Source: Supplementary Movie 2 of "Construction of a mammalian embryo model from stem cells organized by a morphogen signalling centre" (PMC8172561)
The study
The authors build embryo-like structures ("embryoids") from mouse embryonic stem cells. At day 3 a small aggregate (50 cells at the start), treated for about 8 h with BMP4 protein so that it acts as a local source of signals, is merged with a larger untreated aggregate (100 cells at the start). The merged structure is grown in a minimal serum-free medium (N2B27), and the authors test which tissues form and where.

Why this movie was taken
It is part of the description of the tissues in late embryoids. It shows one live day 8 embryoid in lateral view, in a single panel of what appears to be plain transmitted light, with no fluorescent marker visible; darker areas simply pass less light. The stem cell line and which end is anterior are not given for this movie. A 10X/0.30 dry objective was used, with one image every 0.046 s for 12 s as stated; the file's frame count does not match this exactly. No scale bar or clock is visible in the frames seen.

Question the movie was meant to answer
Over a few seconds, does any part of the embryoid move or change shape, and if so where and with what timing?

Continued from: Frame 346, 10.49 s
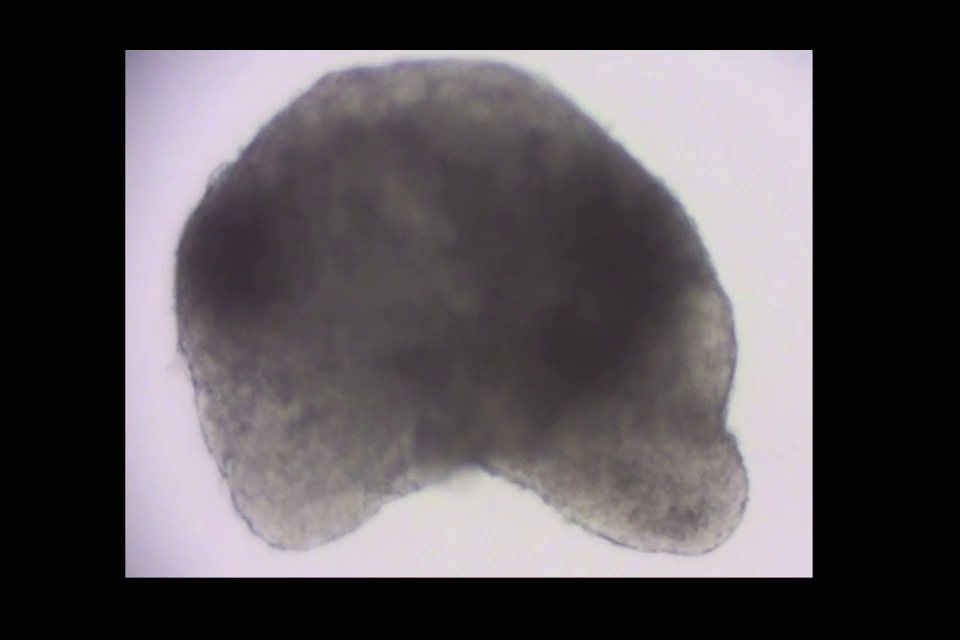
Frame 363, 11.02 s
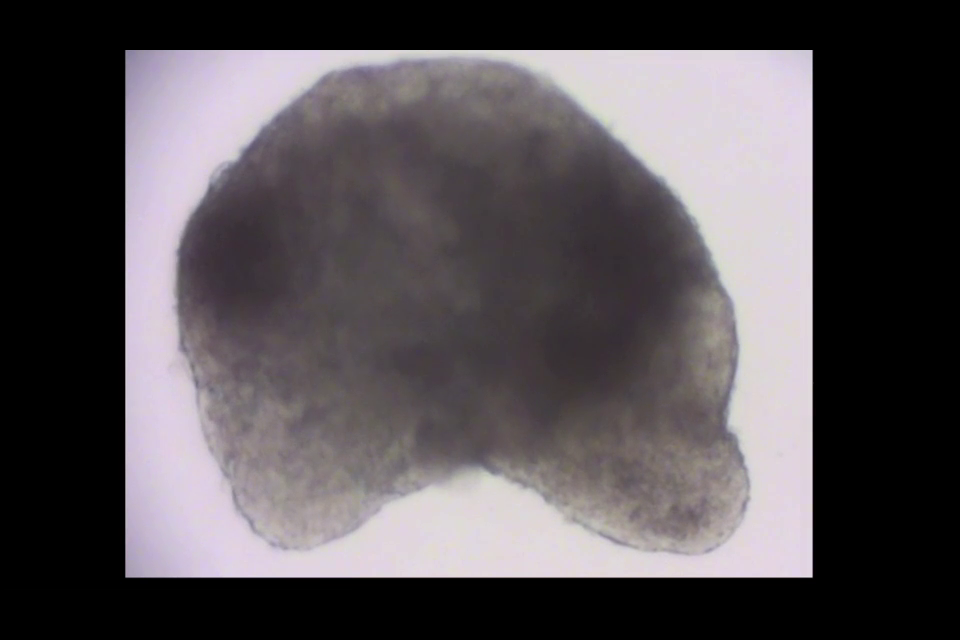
The embryoid beats for the eleventh time, almost filling this interval. The larger lobe starts to shorten at about 10.7 s, is most contracted at about 10.83 s and is mostly relaxed by 11.02 s. The outer wall does not pucker. It keeps its scallops and slides along toward the tip, while the mottled tissue behind it is drawn the opposite way, toward the body. That shear between cover and core suggests that the contracting cells sit beneath the wall, perhaps in a layer or tube that can glide against it, although in plain transmitted light the depth cannot be told.

Deep body tissue and the convex edge again move a few hundredths of a second before the lobe. The order is the same in beat after beat, which supports a fixed starting point in or beside the body rather than cells taking turns to lead.

The whole body also shifts slightly toward its convex side and the smaller lobe. Both flanks share this slow movement, which remains consistent with passive drift.

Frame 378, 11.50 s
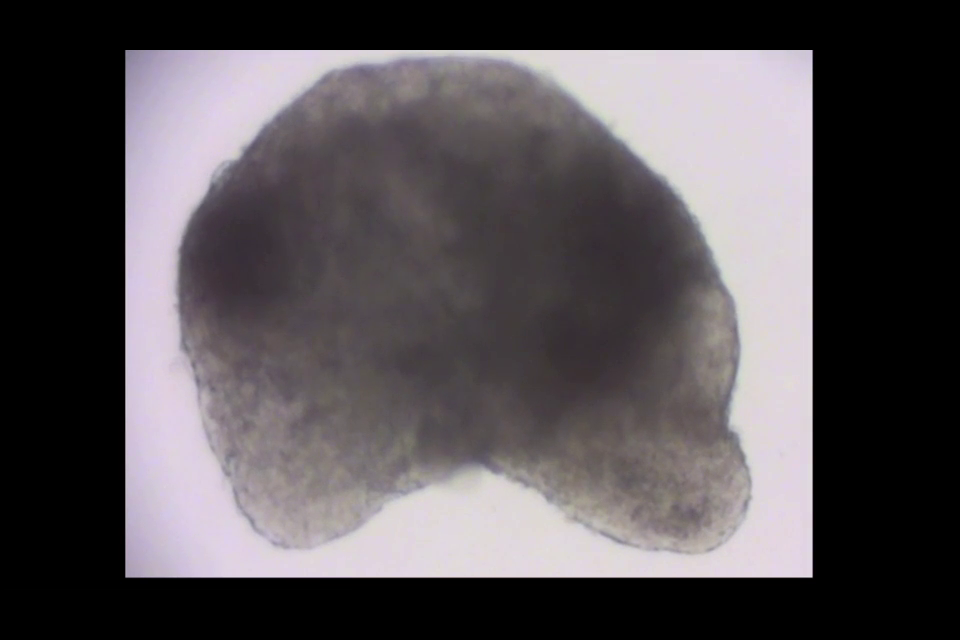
The embryoid is between beats here. The larger lobe completes the last part of its relaxation by about 11.2 s and then stays still until 11.50 s, its core and outer wall back in their resting positions. This quiet phase is the counterpart of diastole. Calcium is presumably low, the contractile cells are extended again, and pacemaking cells drift toward threshold for the next contraction. Over the movie so far the pause has taken about half of each cycle.

The dense flank opposite the loose surface, where shading changes most, keeps a smooth edge and the pale wall beside it keeps its width. The variation inside it is no more than flicker, and this flank has not pulled in time with the lobe.

Both flanks and both lobes shift slightly and gradually toward the smaller lobe, and a little toward the convex side. With no contraction under way, this shows that the slow creep is independent of beating and most probably passive.

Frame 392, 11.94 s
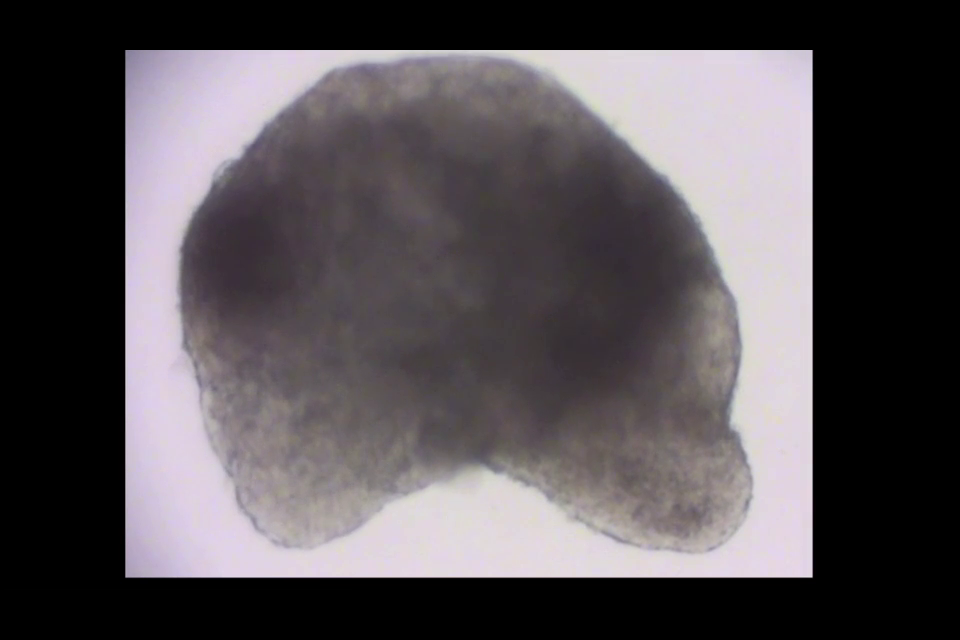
The embryoid makes its twelfth beat. The larger lobe starts to shorten at about 11.7 s, reaches its peak at about 11.84 s and is about half relaxed at 11.94 s. The outer side of this lobe changes most because its scalloped wall has slid toward the tip and the mottled core is still partly drawn into the body.

The beats have come about 1.0 s apart throughout, varying by only a few hundredths of a second, and their size stays nearly constant. Such steadiness needs a stable pacemaker, conduction that does not fail and cells that refill their calcium stores between beats. It makes cardiac muscle the best explanation. Calcium imaging would show where each beat starts, and troponin or other sarcomere markers would establish the cell type.

The flanks and the smaller lobe show only the continuing drift toward the smaller lobe. The force is thus confined to one part of the embryoid, and the thick body absorbs it with almost no change in outline.

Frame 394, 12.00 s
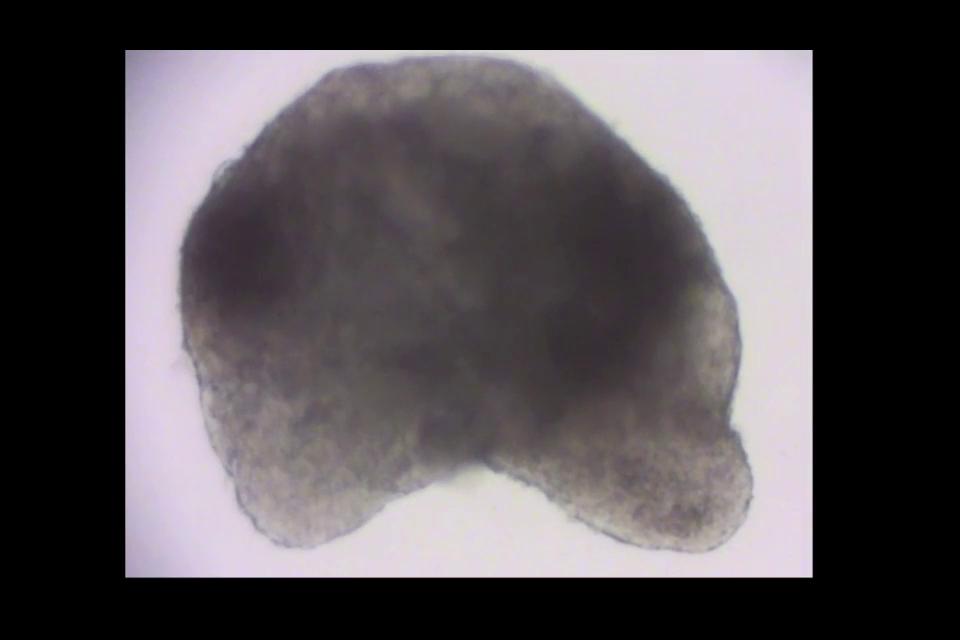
The embryoid spends this last 0.06 s relaxing from its twelfth beat. The core of the larger lobe moves back outward, its scalloped wall slides back from the tip, and the displacement falls from about half of its peak to less than a third. The movement is slight, but it runs opposite to the pull just before, as expected while cardiomyocytes lower their calcium and the stretched neighbouring tissue recoils.

The smaller lobe and the two flanks change only by the slow shared drift. The movie therefore closes on an embryoid with one rhythmically contracting region, at the base of the larger lobe and in the adjoining body, among tissues that stay passive. The rhythm and speed make beating cardiac mesoderm the most probable cause. Its identity still rests on movement alone, because nothing here marks the cells.

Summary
An embryoid starts as two aggregates of stem cells, and the BMP4-treated one is meant to act as a local organizer for its partner. In mouse stem cells BMP4 activates Wnt3 and Nodal and promotes cardiac mesoderm (PMC10233716). By day 8 this embryoid is one continuous body with two dense flanks and two paler lobes around a notch.

Part of it beats. Twelve contractions occur in 12 s. Each time, mottled tissue at the base of the larger lobe is drawn into the thick body by about 1% of the body's length, while the lobe's outer wall slides toward the tip. Both recoil, then rest for about half a second. Deep tissue between the lobe and the middle of the body moves too and nudges the convex edge outward. The smaller lobe and both flanks hardly take part. Such fast, regular, local pulses are best explained by coupled cardiomyocytes, although no marker identifies them.

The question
Yes. The larger lobe and the adjoining body contract about once per second, with peaks from about 0.75 s to 11.84 s. Successive beats are 1.01 s apart on average, varying by about 0.03 s, and each lasts about a quarter of a second at half height. If every image in the file were 0.046 s apart, the interval would be nearer 1.5 s, because the frame count does not match the stated 12 s. The beats are easily missed in widely spaced frames, most of which fall in the pauses. Either rate lies within the range of about 30 to 60 beats per minute reported for early mouse hearts (PMC5059139).

Separately, the whole body drifts by roughly 2% of its length toward the convex side over the first 4 s, then partly back and forth again. It moves sideways toward the loose-surface flank until about 8 s and returns by 12.00 s. Opposite edges move together, so this is probably passive.

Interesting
First, deep body tissue and the convex edge move before the lobe's core in every beat that could be compared, the edge leading by about 0.06 s. Excitation may start in the body and spread to the lobe, but mechanical delay is possible. Confidence is moderate in the order and low in its cause. Fast calcium imaging, before and after blocking gap junctions, would separate them.

Second, the lobe's wall and core move in opposite directions. The contracting cells may form a tube or layer beneath a sliding wall, as a heart tube lies within a cavity. Confidence is low. Optical sections stained for cardiac troponin T, laminin and nuclei would show where the muscle lies and whether there is a lumen.

Third, only one side beats. In other mouse gastruloids beating areas lie mainly toward the anterior (PMC11585638), so this side may be anterior, but that is a guess. Staining beating embryoids for cardiac, neural and tail markers would test it, and show whether the two dense flanks are condensed tissue, folds or dying cells.

